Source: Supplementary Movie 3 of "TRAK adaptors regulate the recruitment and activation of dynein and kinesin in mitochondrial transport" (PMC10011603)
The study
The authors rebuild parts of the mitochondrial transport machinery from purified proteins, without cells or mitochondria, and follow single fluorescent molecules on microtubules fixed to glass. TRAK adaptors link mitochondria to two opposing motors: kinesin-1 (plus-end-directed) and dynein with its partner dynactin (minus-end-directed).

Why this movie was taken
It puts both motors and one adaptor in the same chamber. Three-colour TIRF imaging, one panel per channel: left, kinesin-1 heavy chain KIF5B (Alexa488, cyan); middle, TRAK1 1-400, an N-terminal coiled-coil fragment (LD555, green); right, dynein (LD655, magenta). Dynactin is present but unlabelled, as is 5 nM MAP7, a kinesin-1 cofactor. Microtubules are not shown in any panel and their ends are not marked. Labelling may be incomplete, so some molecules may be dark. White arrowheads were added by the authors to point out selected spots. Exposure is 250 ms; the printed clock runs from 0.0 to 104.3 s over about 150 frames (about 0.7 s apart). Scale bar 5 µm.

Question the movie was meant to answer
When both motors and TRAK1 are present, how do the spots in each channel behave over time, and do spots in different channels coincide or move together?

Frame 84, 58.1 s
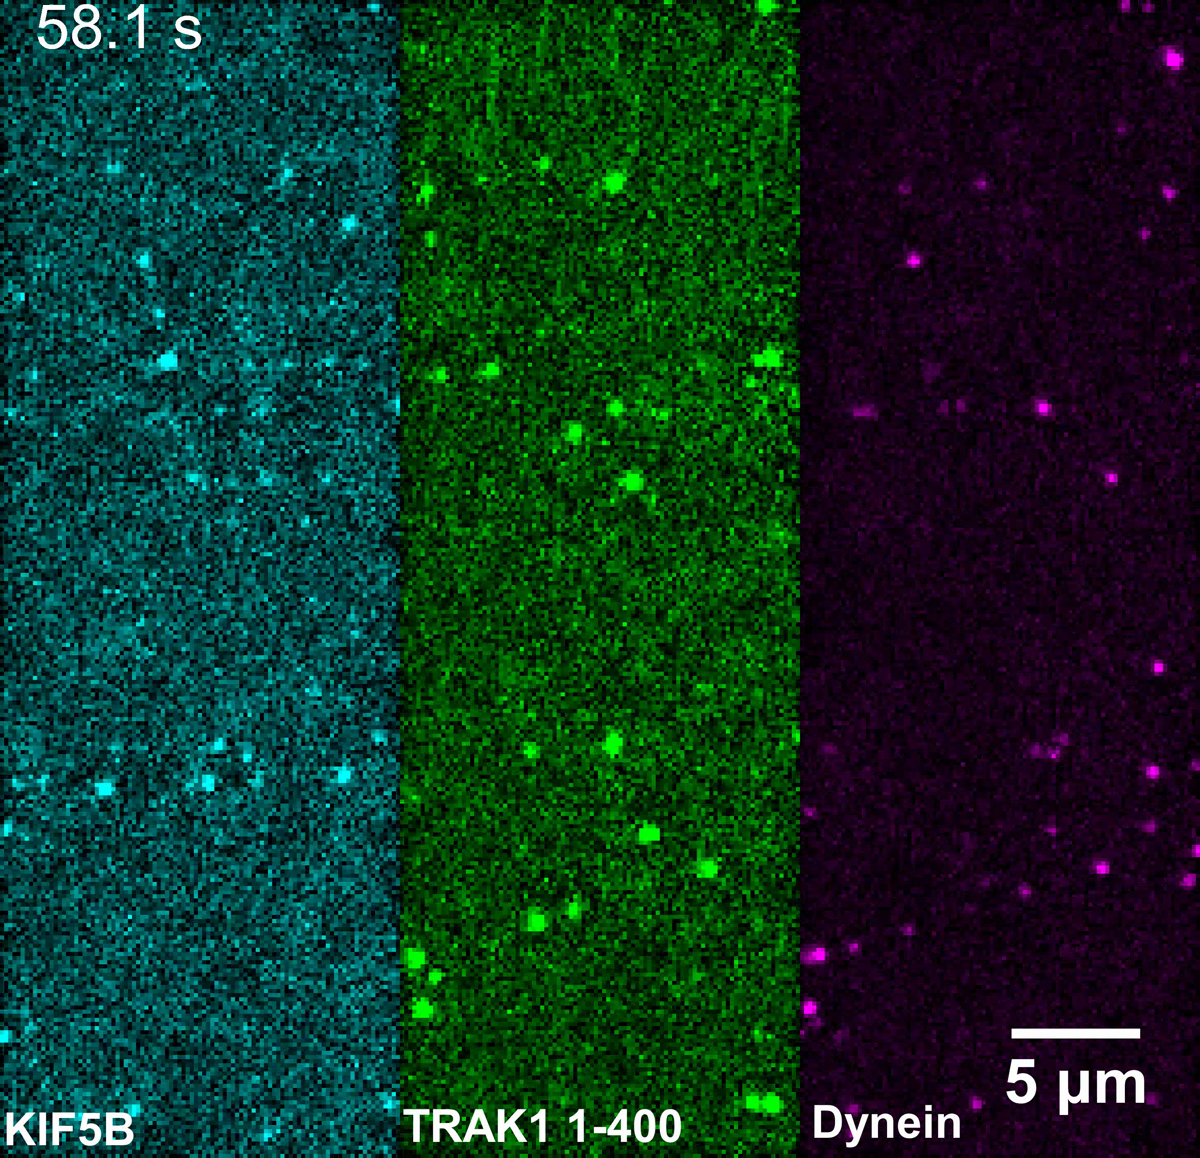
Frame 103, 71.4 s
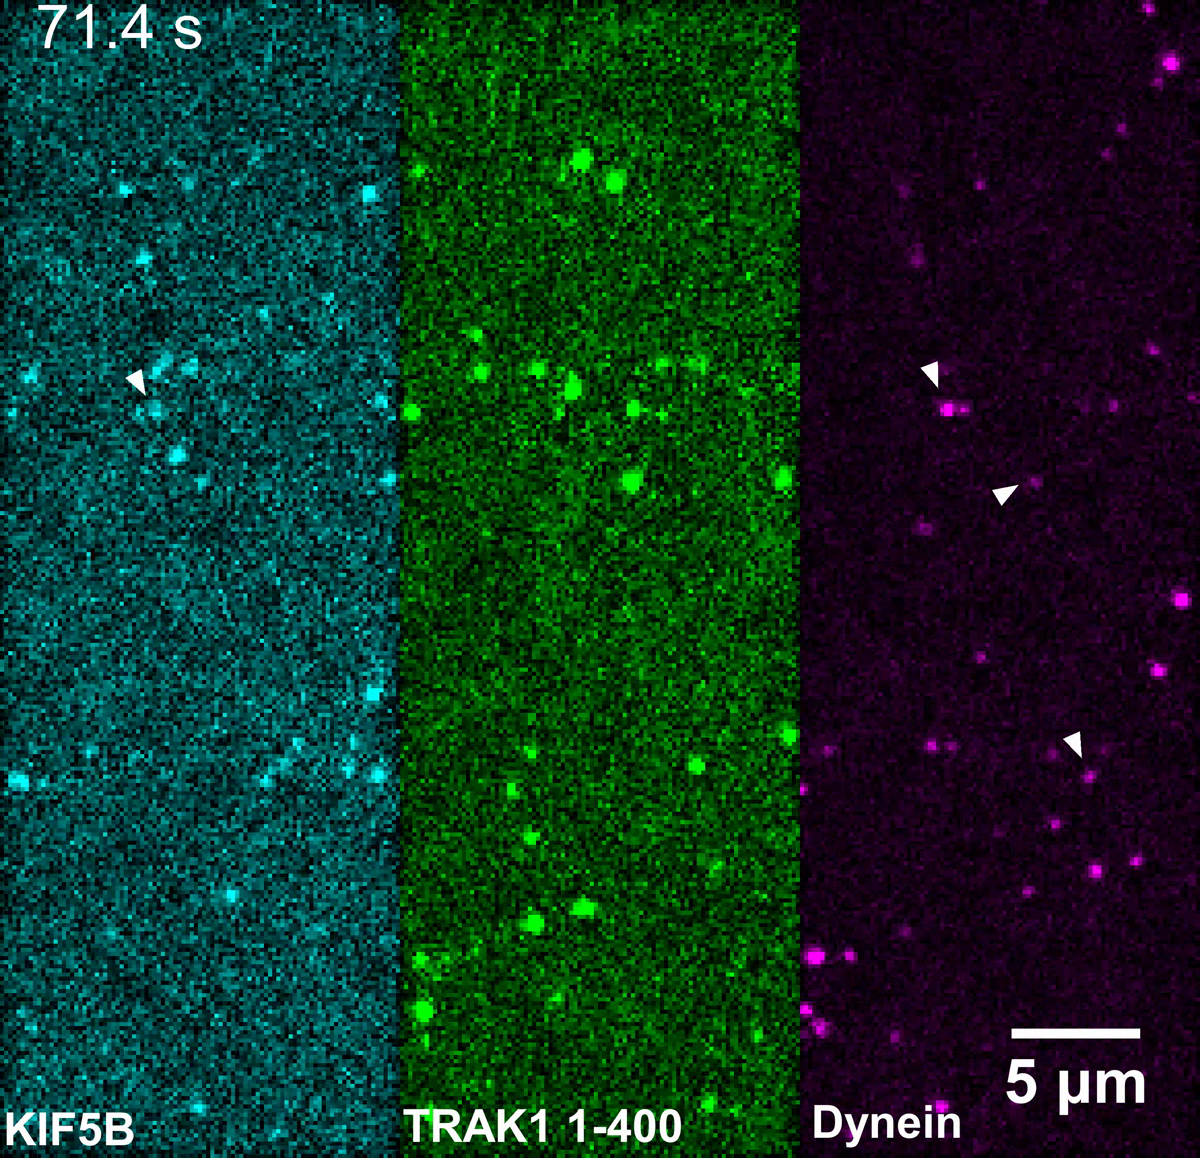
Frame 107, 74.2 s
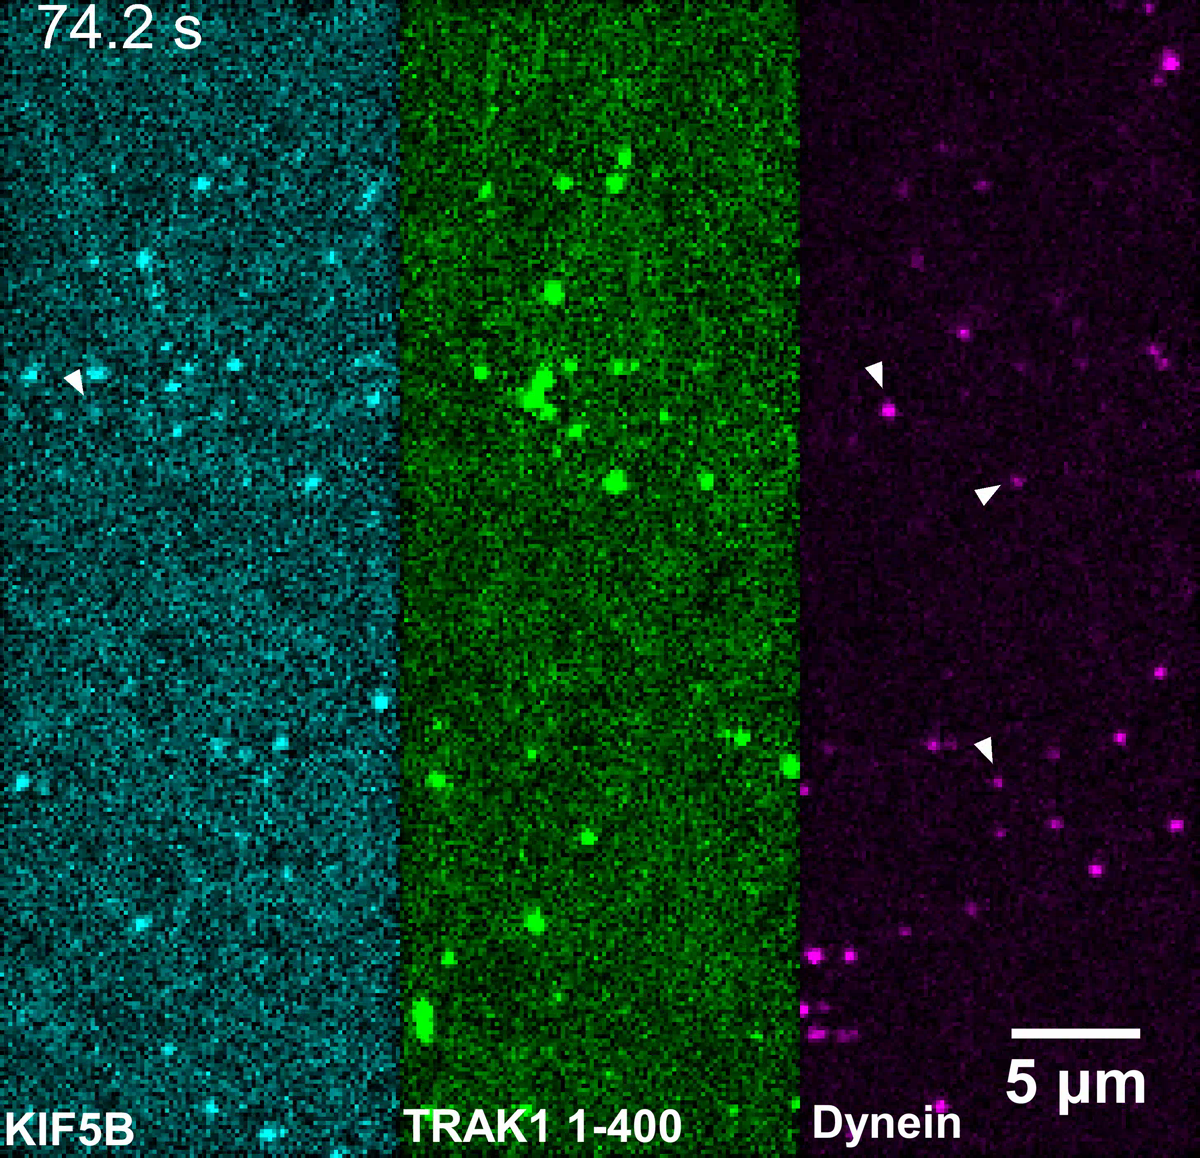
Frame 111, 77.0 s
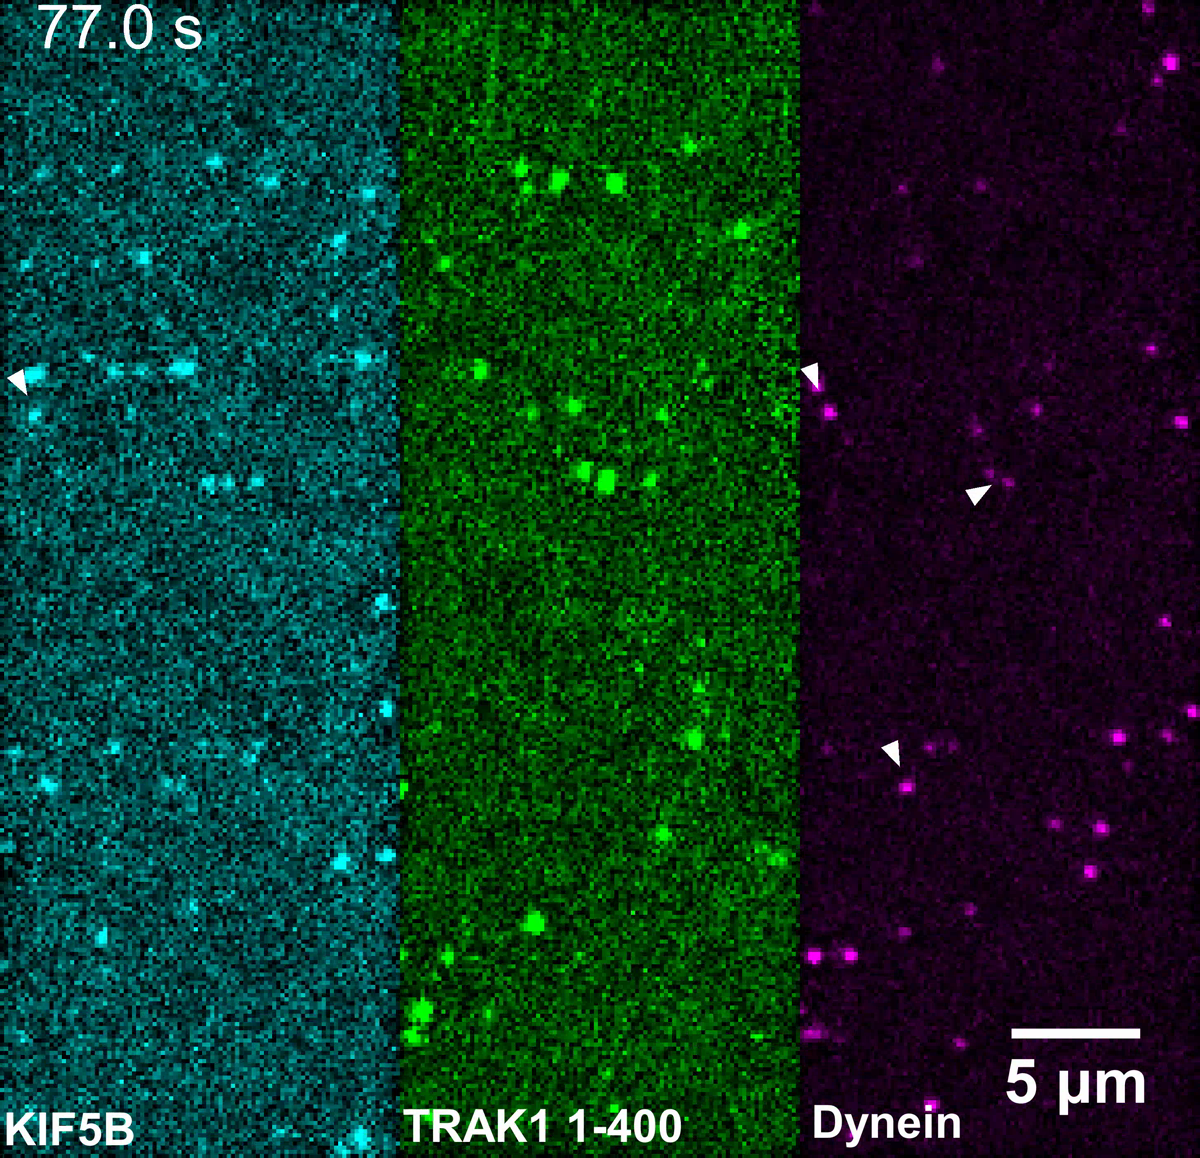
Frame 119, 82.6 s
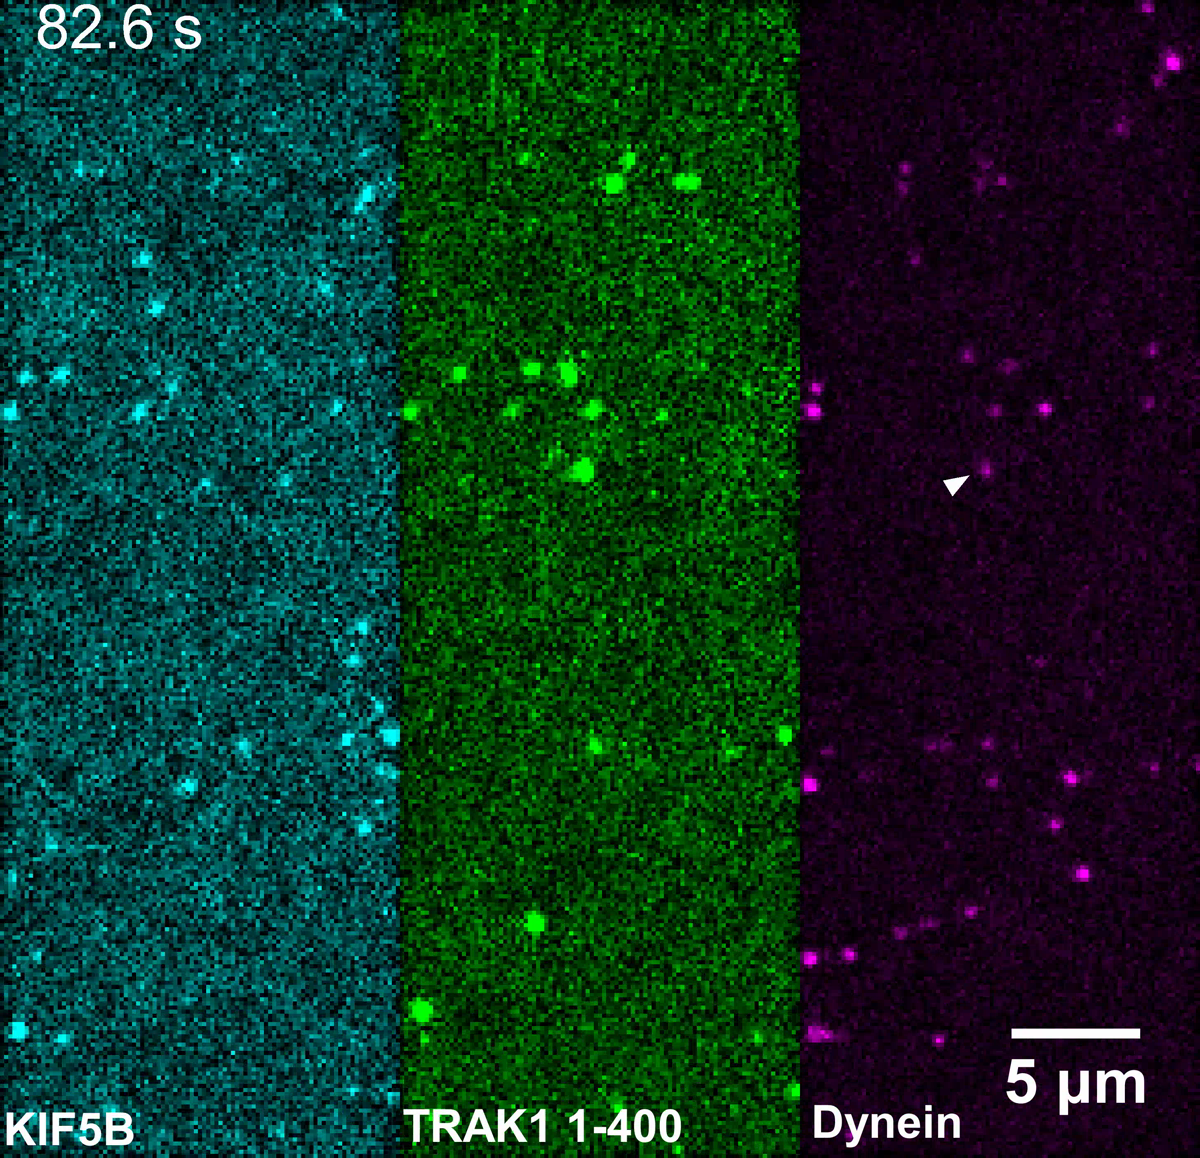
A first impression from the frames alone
TRAK1-dynein pair runs fast against the kinesin traffic of its row. Seen: TRAK1 and dynein stay matched over about 4.5 µm at 1.2-1.3 µm/s (70.7-74.2 s), with no KIF5B keeping pace, while a KIF5B on the same row runs the other way. The other fast KIF5B and TRAK1 runs noted on this row go opposite to the pair. Known: dynein-dynactin needs an activating adaptor for long minus-end-directed runs. Inference: this is the best candidate for TRAK1 1-400 activating dynein without listed Lis1 and with kinesin-1 in the same chamber. A hidden antiparallel microtubule with a dark kinesin would look the same.

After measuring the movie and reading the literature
One dynein-TRAK1 pair runs against kinesin traffic
On one microtubule line, a single dynein and TRAK1 pair was seen running for about three seconds against the kinesin traffic, which fits TRAK1 switching dynein on, a behaviour the authors already report and count.

Tests that could not be run come first. Microtubule polarity, dynactin, a dark kinesin, and removal of kinesin, dynactin or TRAK1 cannot be checked here, so the mechanism is inferred from direction and co-movement.

The run is real, as one event. At frames 102-106 a dynein spot moves right 4.8 µm at 1.67 ± 0.04 µm/s with a TRAK1 spot close behind; the first reader's 1.2-1.3 µm/s is too low. Moving the path to 690 other places never matched the weakest-frame signal in either channel. The evidence has limits. Frame 104 is overlapped by a bright particle on a crossing microtubule; at frame 106 TRAK1 has two candidate positions, one 1 µm from the dynein. A 4-frame TRAK1 track alone is no more than chance gives, so the match between channels carries the claim.

I counted linked tracks on the row over the whole record, with shuffled frames as control. Of tracks of seven or more frames, KIF5B gave 0 right and 5 left, TRAK1 0 and 12, dynein 0 and 3. The pair therefore does go against its row. But the three leftward dynein runs also carry TRAK1, so 3 of 4 dynein-TRAK1 co-runs here go with the kinesin, as passengers would.

"No KIF5B" is weaker than the first reader implied: most leftward TRAK1 runs, presumably kinesin-driven, also lack clear KIF5B. Only direction and, modestly, speed (1.67 against 1.1-1.3 µm/s) argue against a dark kinesin on a hidden antiparallel microtubule. I put an active dynein-dynactin-TRAK1 complex at about 80% and that rival at 14%.

A second counter-run of dynein with TRAK1, 14 frames long, lies at y~785, where kinesin traffic is partly two-way. No other movie can repeat the test; movie 4, without dynein, looked one-way on two readable lines, a partial control with a shorter TRAK1.

None of this is new. The source paper shows TRAK1 1-400 activating dynein-dynactin without Lis1 (Fig 1; Supp Fig 1, n=341), plots 130 minus-end complexes at 5 nM MAP7 with kinesin present, reaching about -1.7 µm/s (Fig 4b), and says kinesin is excluded from them. The TRAK2 lysate study saw similar rare, fast, short runs.

Whether the pair stopped on meeting oncoming kinesin-TRAK1 is unsettled: dynein also appears further along the same line. That would need many meetings scored in raw data.

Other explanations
1. Dark kinesin on a hidden antiparallel microtubule, carrying TRAK1 and passenger dynein: about 14%. For: microtubules unseen; most leftward TRAK1 runs also lack clear KIF5B; passenger dynein is seen 3 times on this row; row y~785 carries two-way traffic. Against: 0 long rightward tracks in any channel in 104 s; the pair is about 30% faster than the row's kinesin traffic.
2. Chance alignment of dynein and TRAK1 spots: about 4%. For: single-channel 4-frame TRAK1 tracks occur by chance; frames 104 and 106 are ambiguous. Against: 0/690 on the weakest frame.
3. Travel on the crossing microtubule: about 1%; the pair crosses it and stays on the row.
4. Bleed-through or compression: about 1%.

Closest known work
Nearest: PMC10011603 (source, opened): same proteins, condition and result, with 130 minus-end complexes plotted at 5 nM MAP7. Nothing is left as new except that this run is not singled out.
PMC8319186 (opened in passages): TRAK2 in COS-7 lysate, about 3% of runs minus-ended without added LIS1, under 5 µm, up to 2 µm/s. Same: rare, short, fast minus-end TRAK runs. Differs: TRAK2, lysate.
PMC10662051 (abstract only): dynein-dynactin-BICD2 and kinesin-3 on vesicles reverse; different adaptor and cargo.

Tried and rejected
First directional filter: it counted segments, not runs, and missed the pair's TRAK1 track; replaced by linked tracks with shuffled-frame controls. Absence of KIF5B as proof: rejected, because most leftward TRAK1 runs also lack clear KIF5B. My earlier argument that the pair is faster than nearly all kinesin in Fig 4b: weakened, because this row's own traffic runs at 1.1-1.3 µm/s. Movie 1 kymographs: too crowded. Matching rows to Fig 4a by eye: none found.

